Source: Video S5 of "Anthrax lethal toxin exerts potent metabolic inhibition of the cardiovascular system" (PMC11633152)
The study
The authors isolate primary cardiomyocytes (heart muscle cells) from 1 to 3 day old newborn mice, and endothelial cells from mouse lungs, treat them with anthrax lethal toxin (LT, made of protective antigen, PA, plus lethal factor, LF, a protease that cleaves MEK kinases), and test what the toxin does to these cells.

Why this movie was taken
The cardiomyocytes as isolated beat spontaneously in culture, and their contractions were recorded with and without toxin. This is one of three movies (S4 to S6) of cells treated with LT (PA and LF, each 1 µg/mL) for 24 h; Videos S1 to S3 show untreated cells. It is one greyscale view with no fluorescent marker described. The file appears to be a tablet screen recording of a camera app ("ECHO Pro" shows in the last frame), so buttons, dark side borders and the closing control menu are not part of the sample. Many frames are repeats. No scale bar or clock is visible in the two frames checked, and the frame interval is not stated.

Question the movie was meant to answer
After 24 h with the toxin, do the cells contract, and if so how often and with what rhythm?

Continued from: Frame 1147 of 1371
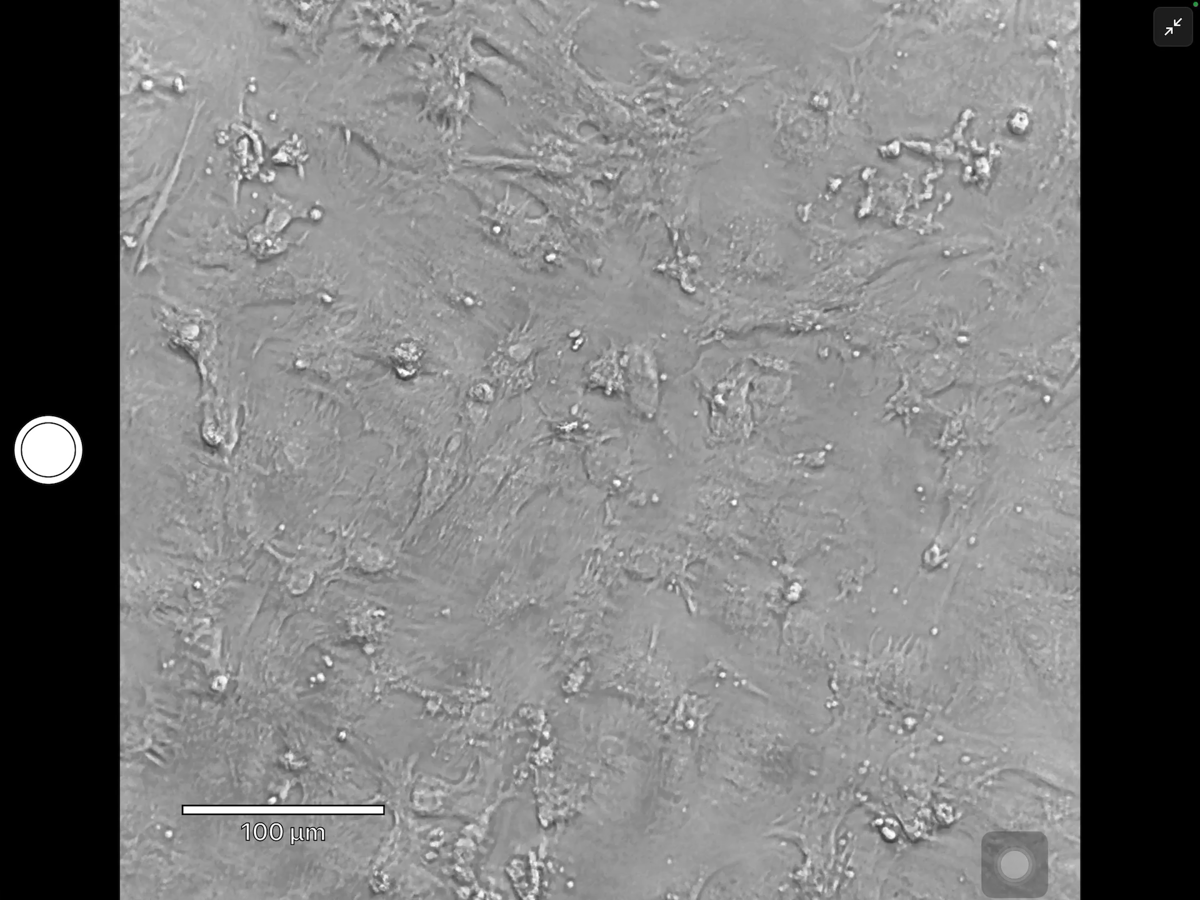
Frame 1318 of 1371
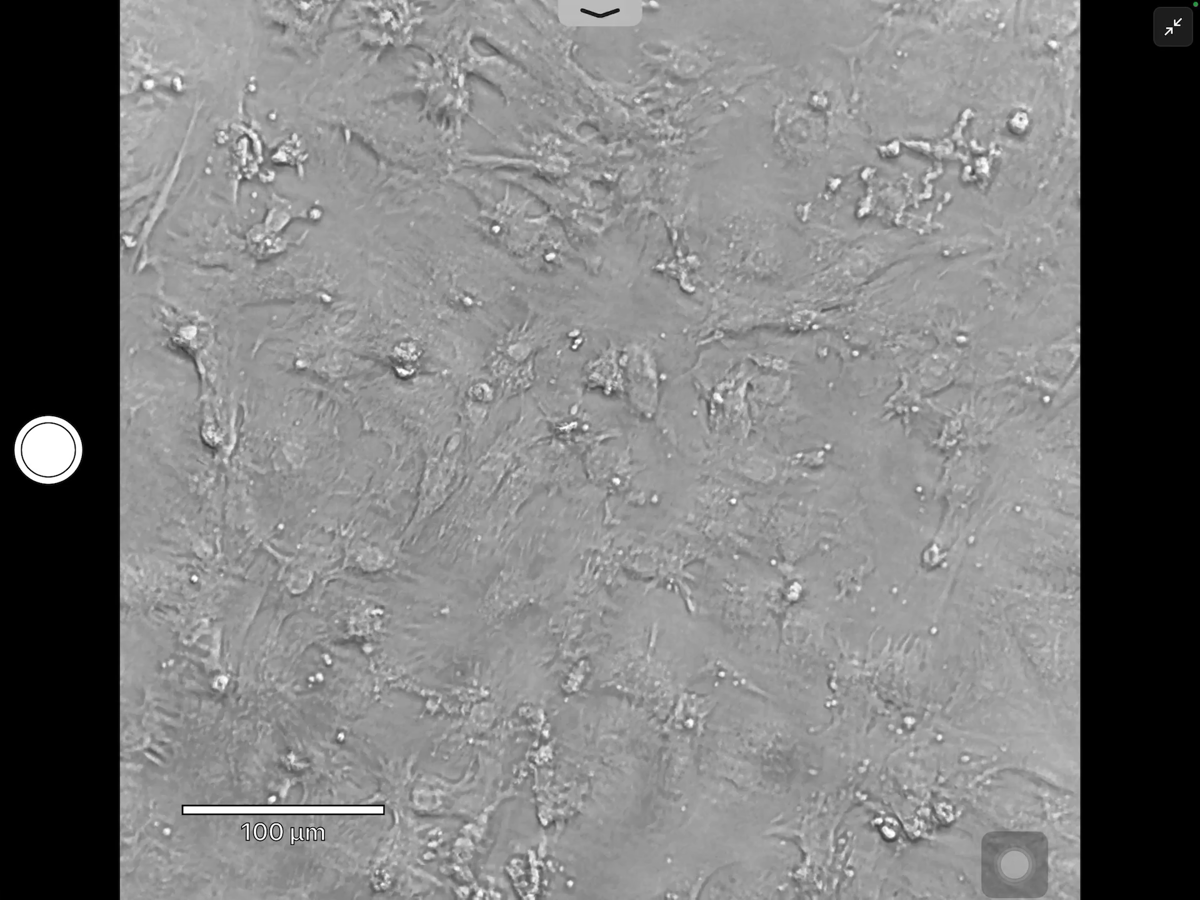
The toxin-treated sheet keeps contracting almost to the end of this interval, at the slowest pace of the run. Seven shared beats occur, the last near frame 1298, spaced about 20 to 26 frames apart (mean about 22.5), or near 80 per minute at the guessed frame rate. About a fifth of the field still moves by more than 0.5 µm each time. Whole-field jitter grows toward the end, perhaps because the tablet is being touched, but the beats remain after it is subtracted. The sheet is relaxed at frame 1318, about one cycle after its last contraction.

Since continuous beating began, the interval has lengthened by roughly a fifth with little loss of movement. Pacemaking is therefore slowing while excitation, coupling and contraction hold up.

The untreated movies also beat across the field, from almost the first readable view, and settle at about 14 to 17 frames per beat. If all files run at the same rate, this culture beats about a quarter to a third more slowly than they do. That fits an effect of LT on pacing, but dishes differ in density and temperature, and one dish cannot settle it.

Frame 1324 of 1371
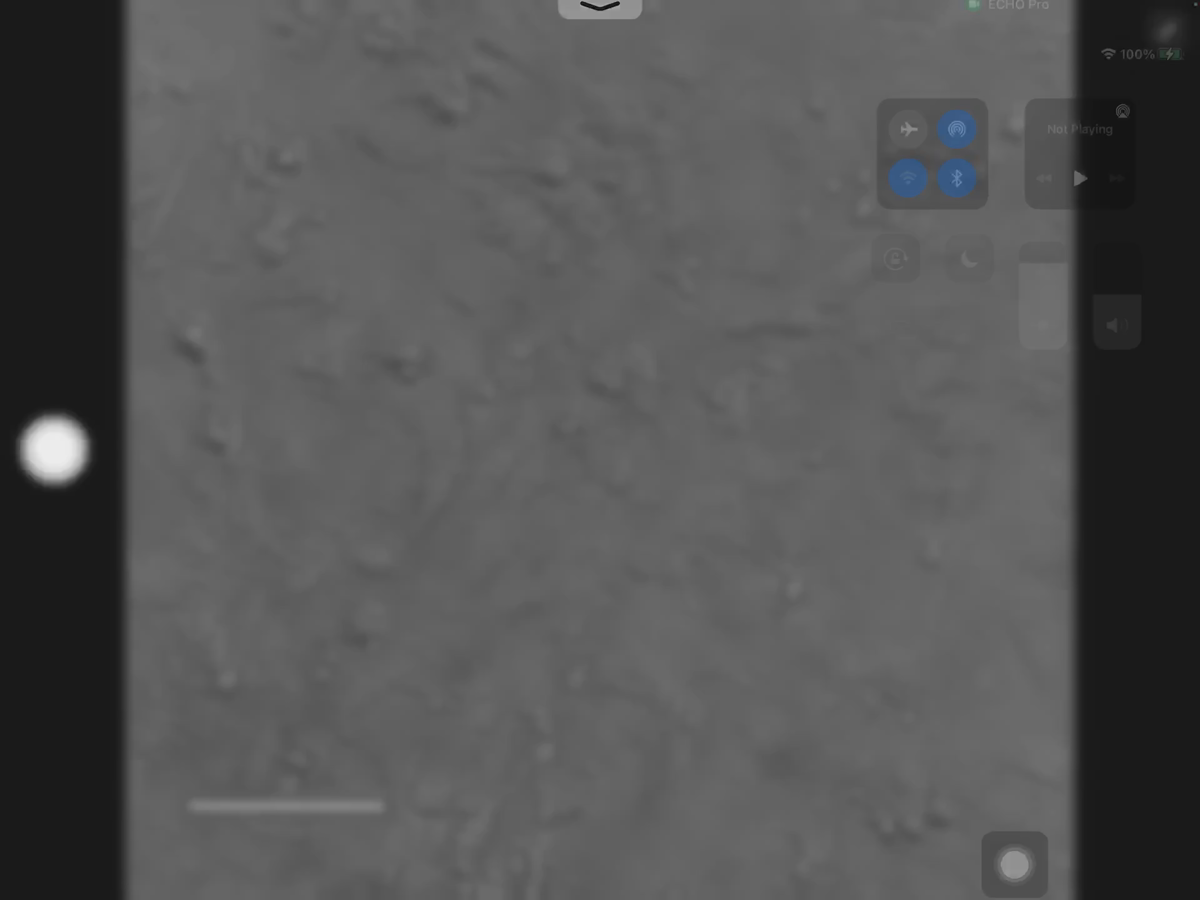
The toxin-treated sheet is relaxed and still spread at its last readable moment. Only two or three clear frames remain before the tablet's menu blurs the view, and they fall just over 20 frames after the last contraction, about when another would be due. The stillness is therefore the gap between beats, not arrest.

The readable record runs through three states. Single cells first twitched out of step; then two shared beats were followed by a pause; then the sheet beat continuously, gradually slowing from about 19 to 22 or 23 frames per beat. After 24 h of LT many myocytes can thus still fire together, release calcium, shorten and relax.

What seems least secure is the maintenance of pacing, since no shared beat occurred for about 8 s at the guessed frame rate before the run began. Loss of a dominant pacemaker, or reversible block of conduction between cells, could each explain that silence. The simultaneous restart at normal reach argues that the junctions themselves were intact.

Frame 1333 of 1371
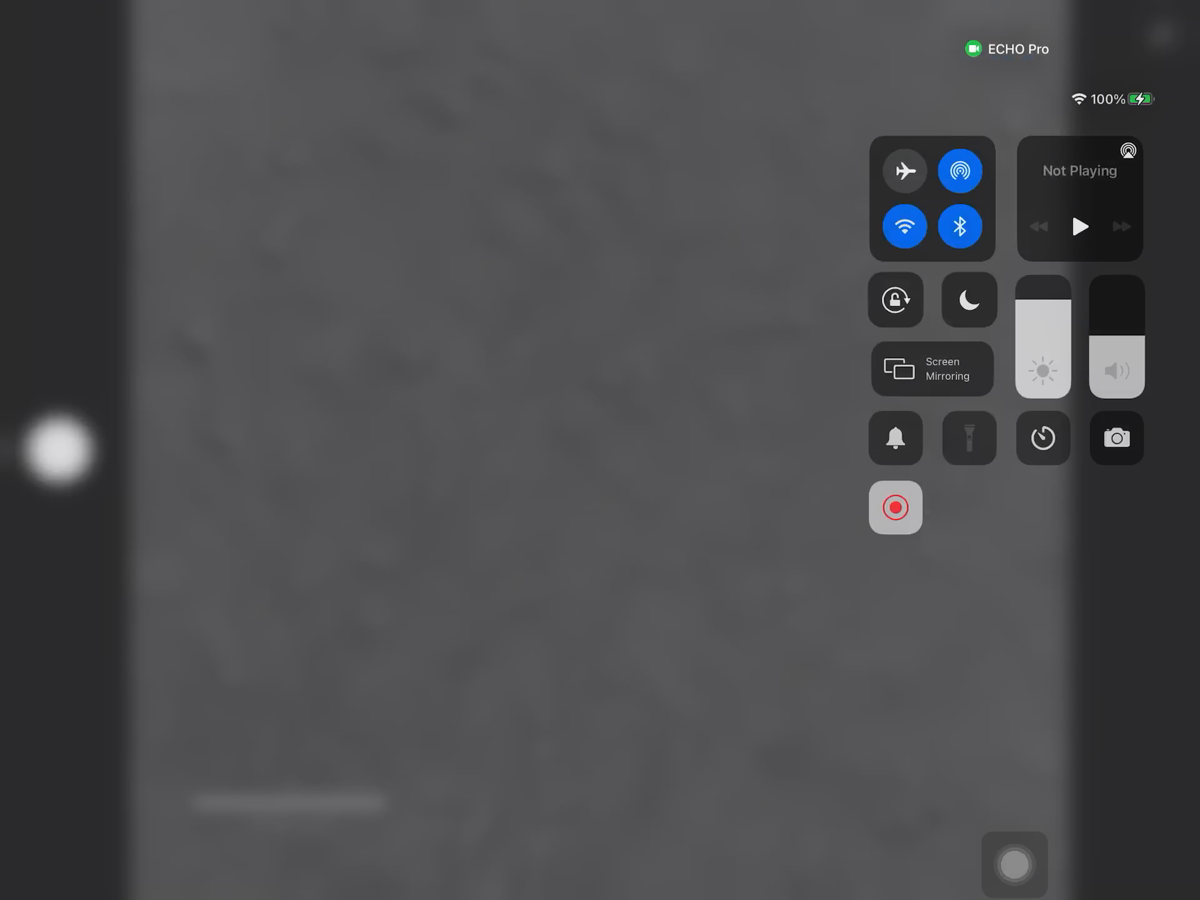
The toxin-treated heart cells can no longer be followed, so this interval shows neither beating nor arrest. The knobbly clumps, star-shaped cells and long process fade together as the tablet's menu blurs the view. Toxin-injured cells would instead round up or peel away at their own pace, over minutes to hours, so the loss of detail is not cell death.

The biological reading stays where the last clear views left it: an attached sheet that was silent as a whole at first, then beat together for nearly 900 frames at a slowing rate. A calcium or voltage dye would show what failed during the early silence. Pacing that captured the whole sheet at once would point to a missing pacemaker; pacing that captured only cells near the electrode would point to poor conduction; and calcium waves confined to single cells would confirm the nature of the early twitches.

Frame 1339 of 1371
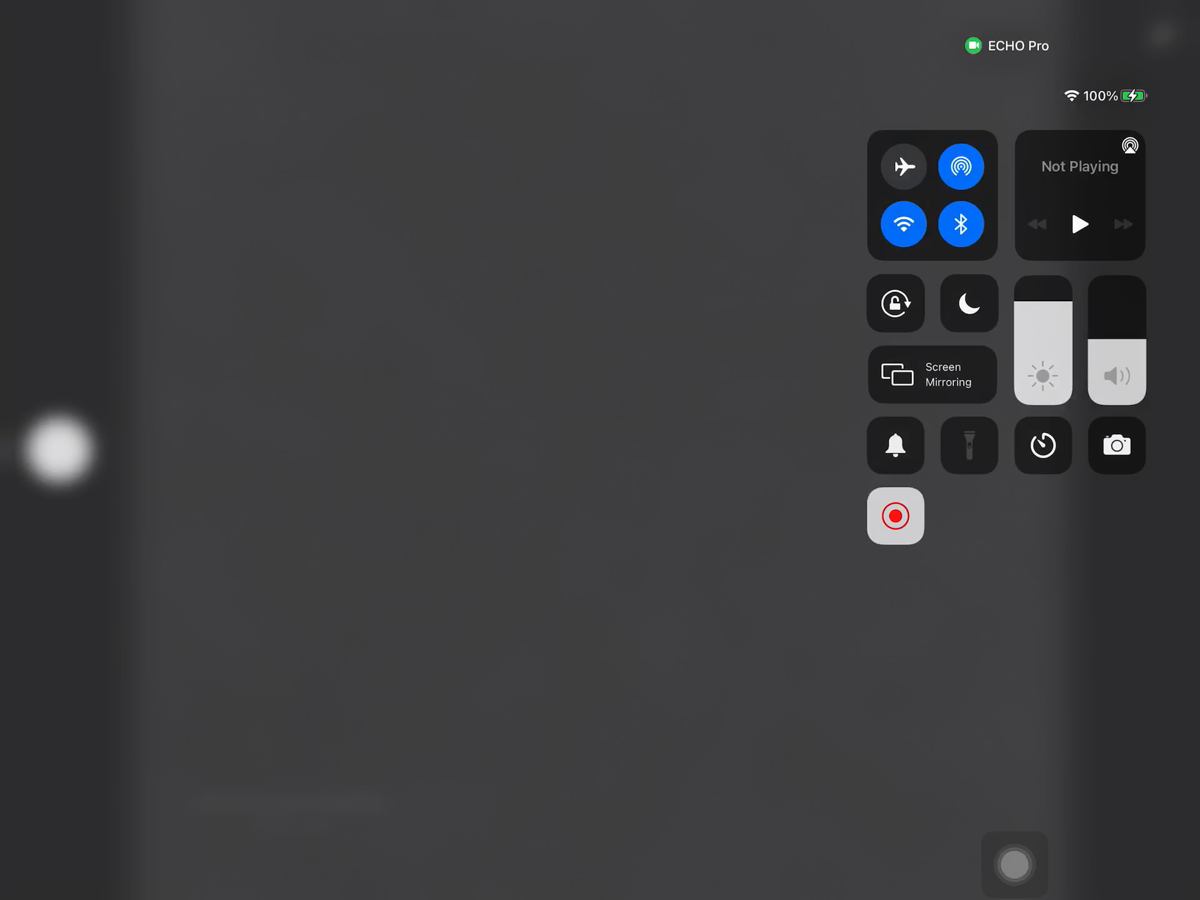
The heart cells' activity cannot be read in this interval. The last faint traces of the sheet fade evenly as the tablet's menu finishes covering the view, and the scale bar fades with them. A process in the cells would not erase a scale bar, so the loss is in the display and says nothing about beating, arrest or detachment after LT.

The evidence therefore ends at the last clear view, with a spread, attached sheet between two beats. The contractions are the firm part of that record: they recur dozens of times, pull separate patches in different directions at once and leave the clumps fixed. Their electrical cause is inferred, since neither voltage nor calcium is imaged.

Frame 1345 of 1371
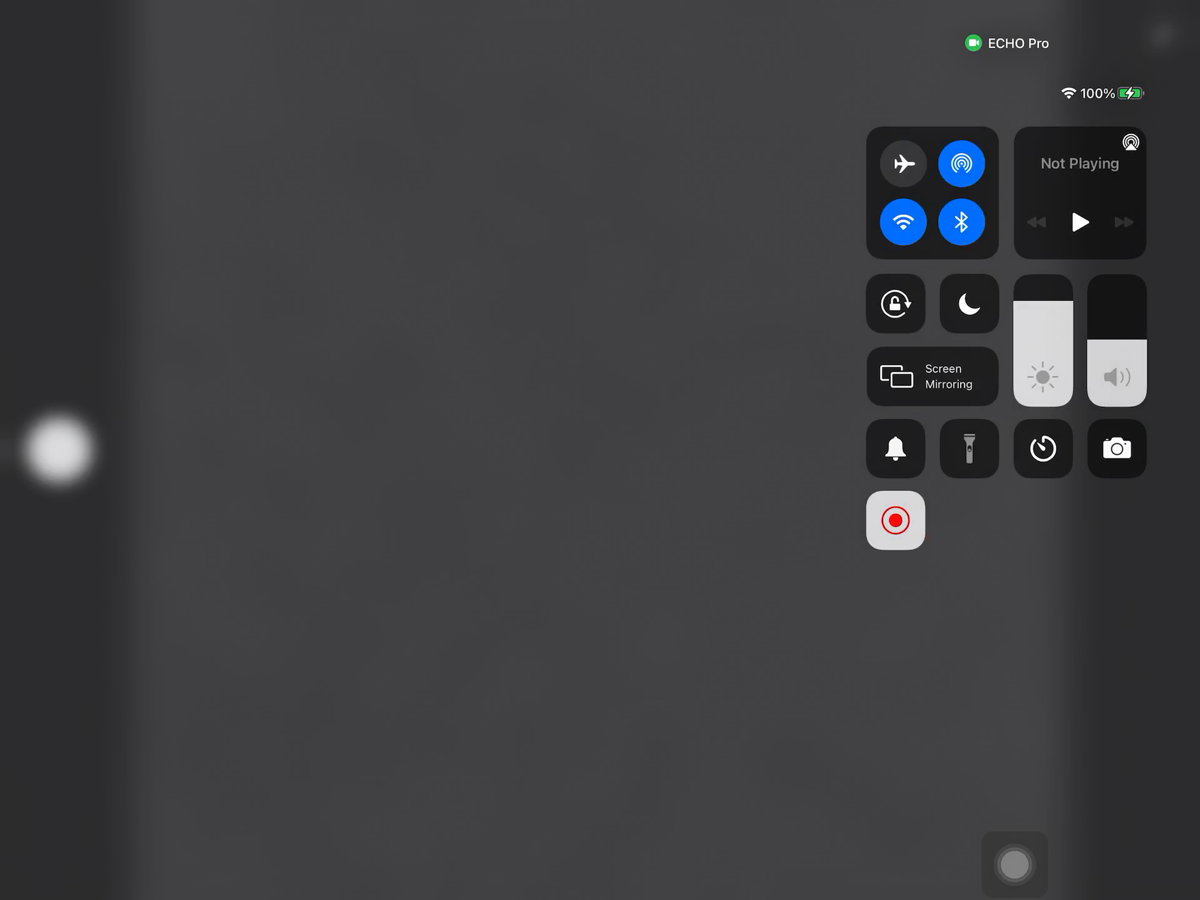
The heart cells are hidden throughout this interval, so nothing new can be learned about whether they beat, rest or detach after LT. No cell edge, clump or process can be made out behind the tablet's menu, and the only changes are in the display.

The answer to the movie's question rests on the earlier clear views: after a day of toxin the culture stays attached, and many myocytes contract together about 45 times, with a long silence and one pause before the rhythm becomes steady. Those views also limit the claim. They sample one field of one dish for less than a minute if the guessed frame rate is right, too short to tell whether runs and silences alternate or whether the run was a single event.

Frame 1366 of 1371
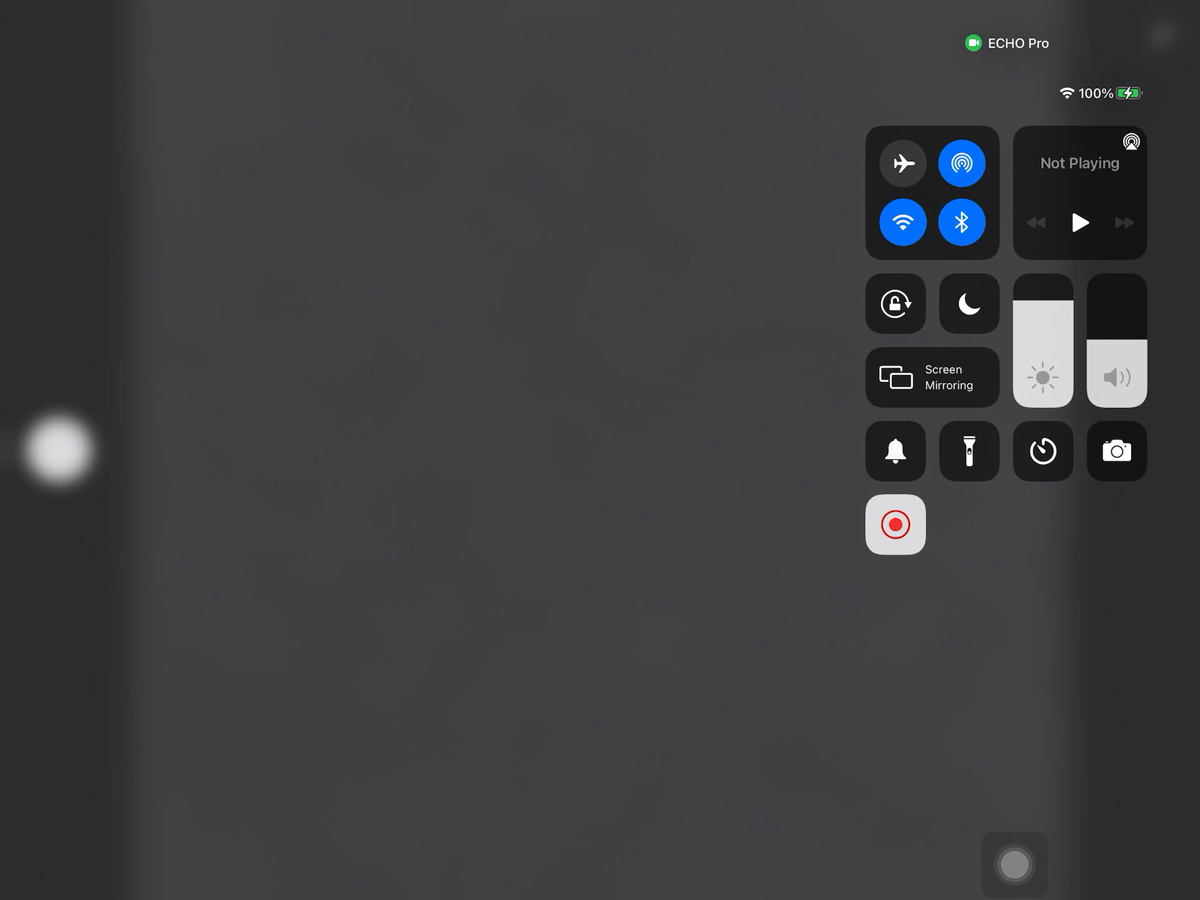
The heart cells stay hidden behind the tablet's menu to the end of this interval, so their beating, rest or attachment cannot be followed, and the only changes are in the menu itself. The conclusion from the clear views stands: an attached sheet that starts silent apart from single-cell twitches, then beats together at a slowly falling rate.

The whole recording lasts about 46 s if it ran at the guessed 30 frames per second, whereas the toxin had 24 h to enter the cells and cleave MEKs. The movie therefore samples one late state and cannot show when any change in beating arose. A silent spell before a run could come from pacemaking that LT has made unstable, from handling of the dish just before recording, or from a culture that beat in bursts before treatment. Following the same field before and during exposure would help separate these.

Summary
Neonatal cardiomyocytes can pace themselves: membrane depolarisation admits calcium, the sarcoplasmic reticulum releases more, sarcomeres shorten, and calcium removal lets them relax. Gap junctions can spread each beat. In other work, LF cleaves MEKs inside cells; effects on beating would probably arise indirectly, through pacemaking currents, calcium handling, coupling or survival.

After 24 h of LT, the culture is a spread, attached sheet, readable from about frame 73 to 1321. Times assume 30 frames per second, a guess. It passes through three states. Until about frame 330 (11 s) the sheet as a whole is silent, while single cells here and there twitch by up to about 1 µm, out of step. At frames 335 and 356 the whole field contracts together, then pauses for 64 frames (2.1 s). From about frame 415 (13.8 s) it beats without a break until the last contraction near frame 1298, relaxing just before the tablet menu hides the cells. Each beat moves about a fifth of the field by more than 0.5 µm, with the strongest spots moving 2 µm or slightly more from one extreme to the other.

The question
Yes, the cells contract, about 45 times together in this recording. The first part is irregular: roughly 250 readable frames (8 s) without a shared beat, two beats, a pause, then a run. Within the run the rhythm is fairly regular, with spacing varying by about 9%, and it slows from about 19 to 22 or 23 frames per beat (about 95 to 80 per minute at the guessed rate).

The three untreated movies beat from almost the first readable view and settle at about 14 to 17 frames per beat, although two of them also have longer, uneven intervals early on. This culture is slower than those if the files share one frame rate. The other two LT movies also start with a silence and two separate beats, but then beat faster, at about 10 to 11 frames. So the feature common to the toxin-treated fields is the silent start with isolated beats, more than the rate of the later run. Three fields each cannot prove that LT caused it.

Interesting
First, all three LT fields fall silent and then start a sustained run several seconds into the recording. LT may make pacemaking intermittent, or light and handling at the start of recording may have set off the run. Confidence in the pattern is high, in its cause low. Untreated neonatal mouse cultures can also pause for several seconds (PMC9541716). Longer recordings, with dishes left undisturbed and treatment hidden from the observer, would test this.

Second, during the silence single cells twitch one at a time, and several patches are drawn first one way and then the other, as if a contraction passed along the cell. Spontaneous calcium waves are the likeliest reason. Once the sheet beats, the streaky cell high in the field still swings the opposite way about half a cycle late. Fast calcium and voltage imaging would separate waves inside cells from late conduction between them.

Third, cells stop returning fully to their resting shape once the run begins: about a quarter of the displacement remains between beats, and this persists as the rate falls. Slow calcium removal could explain it, and LT prolonged relaxation in adult mouse myocytes at higher doses (PMC2954163); gradual drift of the sheet is an alternative. Calcium decay measured at a fixed paced rate, with and without LT and with a PA plus inactive-LF control, would decide.

